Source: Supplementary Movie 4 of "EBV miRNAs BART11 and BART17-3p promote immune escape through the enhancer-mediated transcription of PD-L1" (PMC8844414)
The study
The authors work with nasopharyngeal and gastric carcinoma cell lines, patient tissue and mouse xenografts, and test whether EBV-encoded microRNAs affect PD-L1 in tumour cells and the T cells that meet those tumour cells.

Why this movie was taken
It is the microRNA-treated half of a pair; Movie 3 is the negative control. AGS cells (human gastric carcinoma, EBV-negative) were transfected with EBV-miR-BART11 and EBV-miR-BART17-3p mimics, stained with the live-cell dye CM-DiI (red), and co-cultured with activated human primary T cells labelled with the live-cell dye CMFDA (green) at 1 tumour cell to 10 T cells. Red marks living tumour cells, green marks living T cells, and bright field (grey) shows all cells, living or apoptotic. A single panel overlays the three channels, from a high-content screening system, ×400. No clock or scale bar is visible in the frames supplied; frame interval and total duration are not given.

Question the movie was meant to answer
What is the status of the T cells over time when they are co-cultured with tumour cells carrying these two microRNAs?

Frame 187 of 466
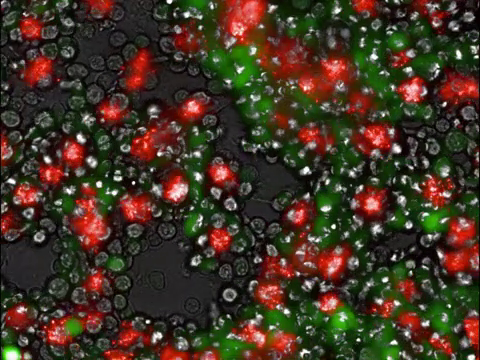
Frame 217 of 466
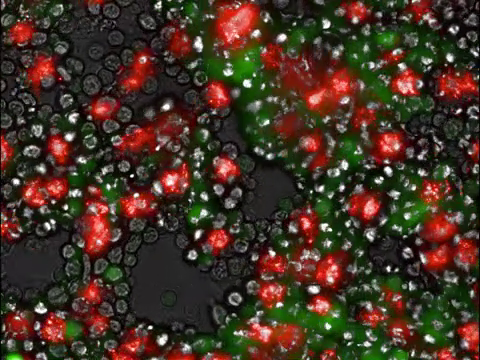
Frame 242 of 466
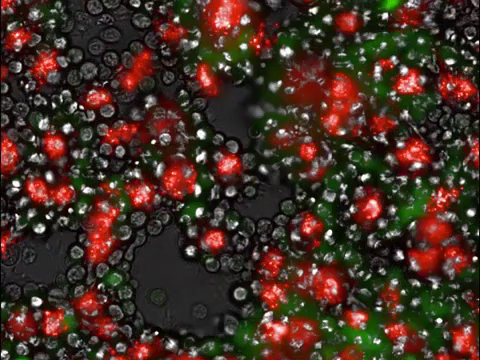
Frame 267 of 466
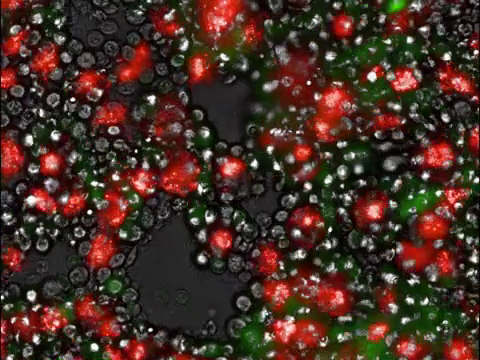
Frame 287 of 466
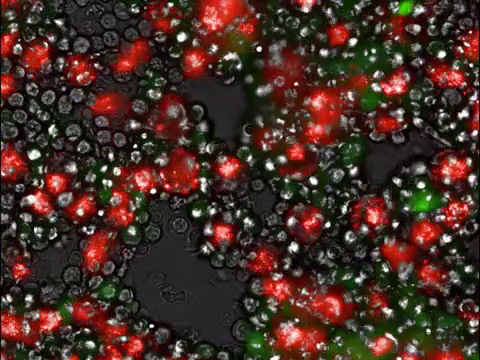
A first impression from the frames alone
One tumour cell under T-cell contact swells progressively into a smooth dome, then loses its outline abruptly. Seen: around 120–187 this cell is compact, bright and crowded by small round cells. From about 217 it widens steadily. By 242–305 it is a large smooth dome with CM-DiI spread thinly and broken into puncta, and by 317–331 the dome outline is gone although CM-DiI remains. Established: perforin pores, and gasdermin E cleaved by granzyme B, can cause lytic swelling of target cells, and a membrane dye can outlast viability. Inference: this is the best single-cell candidate for lytic T-cell killing in the treated field, which would mean microRNA-carrying tumour cells are not simply protected and that counting CM-DiI cells misses deaths. Spreading, reversible blebbing or an overlying cell remain possible; later domes in this cluster come and go.

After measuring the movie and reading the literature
A tumour cell balloons, then its dome disappears
One dye-marked stomach-cancer cell doubled in outline area into a smooth bubble that vanished within two or three pictures, but dye-bright compact material stayed in place and similar bubbles appear in control movies, so the movie does not show that T cells burst it.

The decisive tests for killing, a dye that enters only dead cells and a field without T cells, do not exist for these movies. What can be checked is shape, and in one cell.

In Movie 4's central cluster a compact, bright tumour cell widens into a smooth dome. By hand-drawn ellipses its outline doubles, from about 640-680 px2 at frames 182-212 to about 1350 at 302-307, while its bright-field grain fades. The automatic outline rises with it to frame 237, then becomes erratic because neighbours touch. Three neighbours show no such growth over 182-302. Dilution of dye is not shown: red minus grey rose slightly and the early cell is clipped. Frames 342-356 are later scenes out of order, after the event.

The rim goes within two or three images, perhaps 3-4 minutes if the movie spans the 120 minutes of Fig. 7a. A frame-difference test does not single out this moment. A red cup remains, and at 332-397 compact, granular, bright red material sits beside a diffuse dome; a rimmed vesicle stands in the cluster at 449-455. That this is the same cell, and whether it lives, is inferred or unknown. A dead body can keep CM-DiI.

Controls weaken the killing reading. In Movie 3 the one cell measured swells 2.3-fold (472 to 1084 px), more slowly and without dimming, then shrinks; a translucent cap turns to debris around 353-385. Fading green may inflate that area. A second Movie 3 cell is a red core in a translucent shell, and two Movie 1 cells show a rimmed sphere and a side bleb. Movie 4 has dim domes from its start. Ballooning is thus not confined to the treated fields, but no rate was compared, and no control repeats the quick loss of a red dome. Since T cells are in every movie, killing in both arms is not excluded.

I favour a large bleb or oncosis-like swelling whose dome was lost (about 55%), with T-cell lysis and a stacking or height effect at about 20% each. The wider claim, that microRNA-carrying tumour cells are not simply protected, is already plotted: Supplementary Fig. 12b shows treated AGS survival falling to about 45% at 360 min, against about 5% in control. The nearest paper opened, a review of gasdermin E, describes swelling, blebbing and rupture under granzyme B with molecular proof; the search listing also shows swelling without lymphocytes. What remains is one undescribed example.

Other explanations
1. Lytic killing by T cells (perforin or gasdermin E): about 20%. For: swelling, smooth dome, quick rim loss, small round cells touching. Against: compact granular dye body afterwards; ballooning in controls (but T cells are present there too, so control domes do not exclude killing in either arm); contact is near universal at 1:10; green over the cell stays at 4-9 grey levels, though many T cells have lost green so this is a weak test. No death dye.
2. Overlying cell, stacking, or a local change in height or focus: about 20%. For: clusters pile up, diffuse out-of-focus red domes are common, neighbours and position become less stable after 302. Against: gradual growth over 182-302 with three neighbours not growing.
3. Splice or compression artefact: about 5%; misplaced scenes begin only at 342.
Cause within the best account (T cells without lysis, transfection, dye, light, culture stress) cannot be separated: no movie lacks T cells.

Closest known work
Nearest opened paper: PMC10725489 (opened by keyword), a review: granzyme B cleaves gasdermin E, giving pores, swelling, blebbing and rupture; gasdermin E is epigenetically silenced in primary gastric cancer. Same: shape change, lymphocyte setting. Differs: molecular proof there, none here. What is left as new is only one undescribed example of ballooning in this co-culture. PMC8844414 (source, opened by passages and figures): same movie; reports T-cell dye loss and tumour survival, not ballooning. Listing only, not opened: PMC8304688 (bubble-like pyroptosis), PMC3513597 (oncosis: sodium entry, swelling, blebbing, rupture without lymphocytes), PMC6733836 (silver-induced irreversible blebs in glioblastoma cells), PMC13396504 (repair of perforin damage in tumour cells).

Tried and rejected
Scene splice as cause: rejected, misplaced scenes are only 342-356. Whole-field focus or shift jump at the rim loss: rejected for 302-317; a 4.6 px shift follows at 322. Automatic area over the whole course: not reliable from 242, zeros at 277 and 287-307. Automatic post-collapse area: 338-1431 px as regions merged, not used. Local frame-difference test for a sudden collapse: came out against a distinctive jump. Dome rate per arm: not measured; one field per condition, domes picked by eye and not blind.

